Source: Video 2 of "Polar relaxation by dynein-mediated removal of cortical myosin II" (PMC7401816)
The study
The authors film one-cell C. elegans embryos by fast spinning disk confocal microscopy to ask how the mitotic spindle and its astral microtubules influence the cortical actomyosin network during cell division. Embryos stay in their eggshell on a coated coverglass, without being flattened.

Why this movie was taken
It is part of the basic description of myosin II in embryos without a stated RNAi or drug treatment. Non-muscle myosin II (NMY-2) is tagged with GFP at its own gene, nmy-2(cp13), and is the only marker, shown in greyscale (brighter means more myosin II). There is one panel, showing the midplane of one embryo; the imaging method described covers a section about 2 µm thick, in 0.5 µm z-steps. The caption gives the period as prometaphase to anaphase. Frames are 1.25 s apart, and the printed clock runs from -127.5 s to 245.0 s; zero is probably anaphase onset, but the caption does not say so. Embryo orientation is not labelled. Scale bar 10 µm.

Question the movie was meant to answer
Where is myosin II in the embryo, at the cortex and in the cytoplasm, and how do its location and any movement compare between stages of mitosis?

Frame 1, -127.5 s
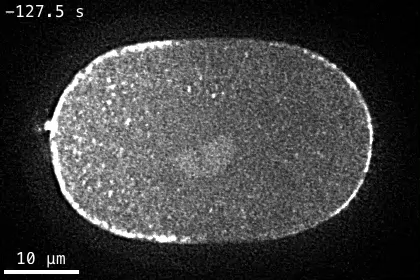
The one-cell worm embryo divides within its eggshell by coupling a mitotic spindle to a thin contractile cortex of actin and non-muscle myosin II beneath the plasma membrane. NMY-2 assembles into bipolar filaments that slide actin and generate tension, and RhoA signalling activates it. In earlier work, polarity establishment drew cortical myosin toward the anterior, and after anaphase onset the spindle and its asters confined contractility to an equatorial furrow. The study asks how astral microtubules influence this network; this untreated embryo provides the baseline.

The embryo is already polarised and shows no furrow. Myosin forms a thick, clumpy cap over one end, ending sharply about 4 µm short of mid-length, and I take this end as anterior; a bright body at its tip, probably a polar body, fits. A thinner, smoother myosin layer lines the opposite pole, leaving the cortex between them depleted. Myosin puncta also crowd the anterior cytoplasm, perhaps filament clusters or myosin-bound vesicles; a single frame cannot show whether they left the cortex. The faint central patch is one rounded lobe, probably a pronucleus whose envelope has just become permeable so that soluble myosin enters space that excludes yolk granules, consistent with prometaphase, although neither chromosomes nor envelopes are labelled.

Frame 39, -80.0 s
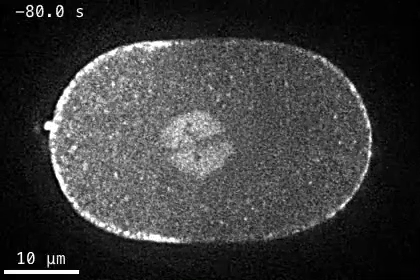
The embryo has opened its two pronuclei to the cytoplasm, and myosin has diffused in. NMY-2 fills one lobe first, its neighbour appears by about -111 s, and the two nearly match by -88 s. The intact envelope's pores hold back proteins above about 40 kDa (PMC10355831), so entry of this large motor reports loss of the barrier. The nuclear space ends up brighter than the cytoplasm, probably because it lacks yolk and organelles, although binding there is possible. The dark seam between the lobes is probably their remaining paired envelopes, and the small dark spots may be condensed chromosomes. The seam lies roughly along the long axis, as expected if the centrosomes at its ends have largely aligned for the spindle.

Meanwhile cortical myosin still creeps toward the anterior: speckles at and just behind the cap edge move at about 1-2 µm/min on both flanks, so the cap is being gathered slightly. This is too slow and local to explain the thinning posterior layer, which dims faster than the cytoplasm, so release or disassembly in place probably contributes there. The cap dims too, but bleaching could account for much of that. The anterior puncta become fewer and fainter and wander without a common direction. No furrow has formed.

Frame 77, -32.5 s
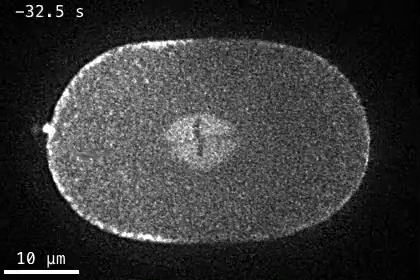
The embryo has brought its chromosomes into a metaphase-like plate. The dark spots of the last note gather into a short bar in each pronuclear lobe by about -64 s, and the bars form one nearly continuous plate across the long axis by -40 s. This supports reading the spots as condensed chromosomes, dense enough to exclude NMY-2. The two parental sets apparently align side by side before joining. The seam weakens and the plate now crosses it, though a stretch persists on the posterior side. In other work a gap opens in the membranes between the pronuclei just after chromosome alignment, about 30 s before anaphase (PMC8956289), which would explain this. The myosin-filled space becomes pointed toward both poles, probably as a bipolar spindle shapes it, and stays slightly anterior of centre.

The posterior cortex loses myosin, its layer falling faster than the cytoplasm until it is faint, which bleaching alone would not do. The anterior cap thins only modestly, about in step with the cytoplasm, so bleaching may explain most of that. Slow anterior creep at the cap edges fades toward the end of this interval, leaving the cortex almost still. Cytoplasmic puncta become scarce. No equatorial myosin band or furrow has appeared.

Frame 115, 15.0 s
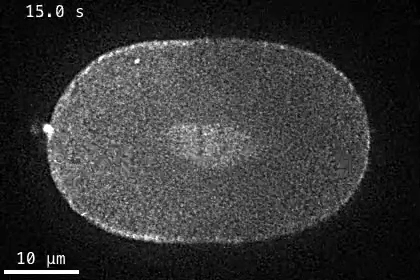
The embryo has entered anaphase close to time zero, which supports reading the clock's zero as anaphase onset. The chromosome plate stays a single sharp bar through -16 s, kinks slightly by -9 s and splits between about 0 and 3 s into two dark bars. By 15 s the sister sets lie about 2.7 µm apart. The posterior set does nearly all the moving, while the anterior set stays almost in place and remains the darker of the two. The myosin-filled spindle region narrows and lengthens, also mostly toward the posterior. In other work, cortical dynein pulls harder on posterior astral microtubules, which would explain this asymmetry.

The anterior cap now thins faster than the cytoplasm bleaches, so its cortex is really losing myosin, while the weak posterior layer persists. The cap's edges blur as the flow reverses: around time zero, speckles on both flanks start creeping toward the equator at roughly 1-1.5 µm/min. Because both flanks do this, a rotation of the whole cortex would not explain it. A few bright cytoplasmic spots appear, but the lasting anterior one stays about 2.3 µm below the cortex, so no inward transport is shown yet. No equatorial band or furrow has formed.

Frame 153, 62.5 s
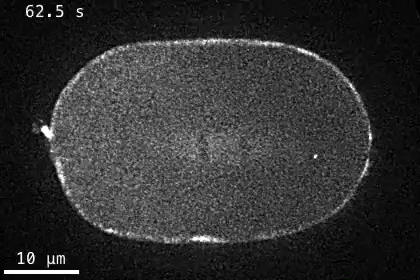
The embryo has switched from losing cortical myosin to rebuilding a contractile cortex, as expected when CDK1 activity falls after anaphase onset and RhoA can activate. NMY-2 sharpens along the posterior shoulder and pole from about 35-46 s. The posterior cortex barely moves meanwhile, so this rise is probably local recruitment. At mid-length, myosin concentrates in a patch on one flank by 46 s, while the opposite equator gains a broader layer. Here recruitment and flow probably combine, because anterior cortex on both flanks now drifts toward the equator at about 2-3 µm/min. This regain argues against bleaching as the main cause of the earlier loss. The one-sided patch makes at most a slight dip, so ingression has not clearly started.

The anterior cortex also contracts: beside the polar body, a myosin-rich stretch flattens inward from about 46 s, so activity is not yet confined to the equator.

The sister chromosome sets keep separating, from about 2.7 to 5.5 µm. The posterior set advances at roughly 0.06 µm/s, while the anterior set hardly shifts, as expected for a spindle pulled toward the posterior. The spindle region becomes more diffuse, probably as its boundary breaks down. Bright spots near the posterior spindle pole linger there.

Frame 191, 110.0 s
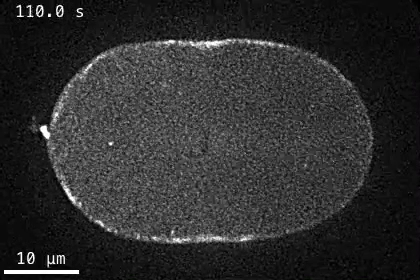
The embryo is now focusing contractility at the equator while the posterior pole relaxes, and cortical flow helps do it. NMY-2 fades from the posterior pole and then the shoulder from about 86 s and is faint by 110 s. Myosin speckles on the posterior side move toward the equator at about 2-5 µm/min on both flanks, and the bright shoulder patch travels about 3.5 µm that way. Similar flow, averaging about 4 µm/min, has been measured in this embryo (PMC5117871). The patch also dims as it goes, so local loss probably adds to the flow. In other work the posterior cortex loses the RhoA activator ECT-2 at this stage (PMC9799973).

The equator builds a broad, patchy myosin band on both flanks. One flank dips by about 102 s and is clearly indented by 110 s; the flank with the early sharp patch broadens without deepening.

Anterior myosin persists. The flattened stretch beside the polar body rounds out as its myosin weakens.

A cytoplasmic spot gives the first clear inward run: it moves about 3 µm from the anterior side toward the presumed anterior spindle pole between 104 and 110 s, fast enough for motor-driven transport. The chromosome sets reach about 6.8 µm apart, with the anterior set lying near the furrow plane.

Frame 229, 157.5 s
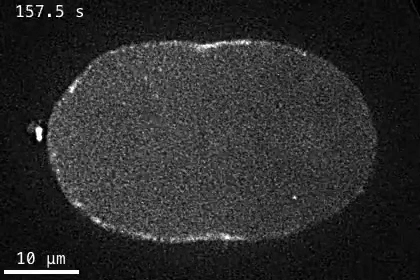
The embryo is keeping contractility focused at the equator, but ingression stays slow, with myosin accumulation outpacing shape change. The leading furrow sharpens into a small kink by about 141-150 s and barely deepens. NMY-2 is strongest at this kink and just posterior to it, while its anterior side dims. The posterior concentration fits the flow: myosin speckles behind the furrow still move toward it at about 2.5-4.5 µm/min before slowing late in this interval. The opposite flank starts a shallow indentation by about 150 s, with myosin concentrating beside it, so the ring now appears active on both sides though still uneven.

The anterior cap becomes thinner and more fragmented. One shoulder flattens from about 134 s around a bright patch, showing that local contraction outside the equator persists. That patch stays almost in place, so the strong flow is mainly on the posterior side.

The posterior cortex remains faint and its pole bulges outward slightly, as expected if equatorial and anterior tension pushes cytoplasm toward a softer pole. A myosin spot first seen about 1 µm beneath the posterior shoulder at 132 s runs inward by roughly 4 µm over the next 25 s, toward the presumed posterior spindle pole, probably carried along microtubules by dynein. The polar body separates from the anterior cortex by 150 s.

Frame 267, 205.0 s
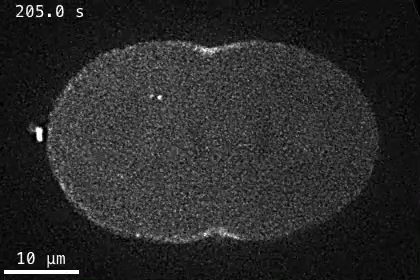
The embryo is gathering its broad equatorial myosin zone into a tighter contractile ring, and this ring now ingresses on both flanks. The flank that lagged becomes a notch by about 174 s and for a while runs slightly deeper than the other; by 205 s both furrows are about 1.1 µm deep, so closure looks less one-sided than before. NMY-2 concentrates at the furrow tips. The bright stretch just posterior to the leading furrow shrinks as its speckles keep moving into the furrow at about 1-3 µm/min, so compaction by flow contributes, with local loss possible as well.

The anterior cortex relaxes as the furrow deepens. Its shoulder patch dims almost in place and the flattened contour rounds out, favouring disassembly over transport to the ring. The posterior cortex stays faint.

Several myosin-rich spots appear in the anterior cytoplasm and drift inward by about 2-5 µm, from both flanks, toward the presumed anterior spindle pole. Some pause for many seconds and their paths cross, so single identities are less certain than the shared direction. Spots before anaphase had no such common direction. This fits dynein-driven transport along astral microtubules, as companion embryos of this study lose such motion without dynein heavy chain or LIN-5, but their origin at the cortex is not seen here.

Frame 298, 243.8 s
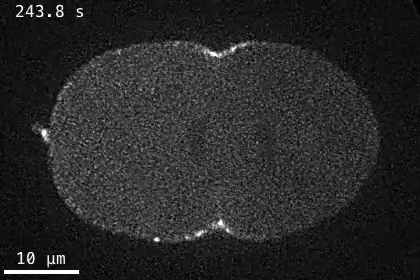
The embryo is tightening its ring into a V-shaped constriction. Both furrows deepen from about 1.1 µm, one reaching about 1.9 µm and the other about 1.5 µm. The flank that lagged earlier now leads, and it is the one whose ingression speeds up, so closure becomes slightly uneven in the opposite sense. NMY-2 brightens into compact spots at the tips and sharp stretches along the furrow walls, as expected if filaments are compressed while they contract.

Cortical flow now converges on the deeper furrow from both sides at about 2 µm/min. On its anterior side a bright cortical punctum moves about 1 µm toward the furrow between 217 and 244 s, and other speckles there move with it, where earlier the inflow had come mainly from the posterior side.

Myosin also leaves the posterior cortex. A short streak forms at the membrane at about 209-214 s, condenses into a spot, and this spot runs about 4 µm inward by 234 s, at roughly 0.2 µm/s toward the presumed posterior spindle pole. The streak may be a membrane invagination pulled from the cortex. Dark patches on either side of the furrow plane, about 9 µm apart, continue the paths of the separated chromosome sets and are probably reforming daughter nuclei excluding NMY-2.

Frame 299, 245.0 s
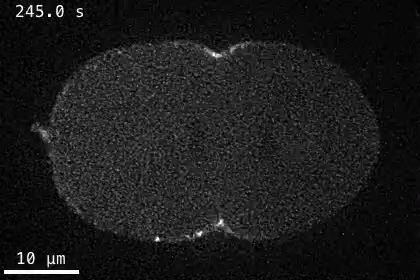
The embryo has not visibly changed in the 1.25 s since the last note: both furrows keep their depth, and NMY-2 stays concentrated at their tips and walls. That is expected for a ring whose ingression only shows over tens of seconds. The cortical punctum anterior to the deeper furrow shifts no more than frame-to-frame noise, as a flow of about 2 µm/min would give over so short a step. The cytoplasm and cortex dim together in a single frame, which is too abrupt and widespread for myosin turnover and is probably an imaging effect. The polar body's signal also looks weaker and more spread out, perhaps from slight movement through focus. The presumed daughter nuclei are too faint to judge in this one dim frame.

The movie ends with the ring only partly closed. Overall, cortical myosin fell through mitosis, returned after anaphase onset and became concentrated at the equator by recruitment and by cortical flow, while the posterior pole lost it. Cytoplasmic spots that had wandered before anaphase moved inward toward the spindle poles later, and one could be followed from the posterior cortex itself.

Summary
The one-cell worm embryo divides by coupling a spindle to a contractile cortex, where NMY-2 filaments pull on actin. At -127.5 s the embryo is polarised: myosin forms a thick anterior cap, a thinner posterior layer and many anterior cytoplasmic puncta. By -80 s NMY-2 fills the pronuclear space, showing that the envelopes have become permeable, and by -40 s the chromosomes form a plate that excludes it. The posterior layer and puncta meanwhile decline, and the cap creeps slightly anteriorly and dims, partly by bleaching. The plate splits within about 3 s of zero, and the sister sets separate to about 5.5 µm by 62.5 s, almost wholly by posterior movement. The cap then loses myosin and its cortex starts flowing toward the equator. Cortical myosin rises again from about 35-46 s, as expected when CDK1 activity falls and RhoA activates. The posterior pole loses it between about 86 and 110 s, as posterior cortex flows to the equator. One flank is furrowed by about 102-110 s and the other by about 150-174 s. The ring is only partly closed at the end, with furrows about 1.5 and 1.9 µm deep.

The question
The movie answers both location and movement. In prometaphase (-127.5 s) myosin is strongly cortical, anterior more than posterior, with many anterior cytoplasmic puncta. By metaphase (-32.5 s) the posterior cortex is weak, the cap persists, puncta are scarce, and diffuse NMY-2 marks the spindle region. Puncta show no common direction before anaphase, and the cortex only creeps. In anaphase and cytokinesis (46-245 s) the cortex regains myosin, the posterior pole loses it and the equator concentrates it. Cortical flow turns toward the equator from about zero, at 2-3 µm/min on the anterior side by 32-62 s and 2-5 µm/min on the posterior side at 72-142 s. Cytoplasmic spots now move inward toward the presumed spindle poles: about 3 µm at 104-110 s, 4 µm at 132-158 s, several anterior ones at 155-218 s, and one from the posterior cortex itself at 209-234 s. Companion embryos without dynein or LIN-5 lose this motion, so dynein probably drives it, though microtubules are unlabelled here.

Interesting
1. Cytoplasmic myosin changes from undirected to inward movement after anaphase onset, most clearly from about 104 s, when the posterior cortex is losing myosin. Removal by astral microtubules may help relax the polar cortex. The direction is clear, its contribution to clearance is not, since few spots leave and cortical flow acts at the same time. Counting spots leaving each cortex while blocking flow or dynein separately would test it.

2. The two equatorial flanks furrow at different times, one indenting by about 102-110 s and the other becoming a notch by about 174 s, yet the late flank is deeper at the end. The lag and its reversal are clear in this plane, their cause is not. End-on imaging of the whole ring would test whether it closes eccentrically.

3. NMY-2 enters one pronuclear lobe before its neighbour, the second appearing by about -111 s. The maternal and paternal envelopes may become permeable at different times, though focus could contribute. I am moderately sure. A nucleoporin marker and an inert fluorescent tracer, imaged in three dimensions, would test this and whether the later brightness reflects yolk exclusion or myosin binding.

4. Anterior cortex flattens locally around 46-62 s and from about 134 s, with bright myosin, then rounds out as it fades. Brief polar contractions may compete with the furrow. The shape change is fairly clear, its mechanism is probable. Imaging a RhoA biosensor with NMY-2, then locally ablating the cortex, would test it.

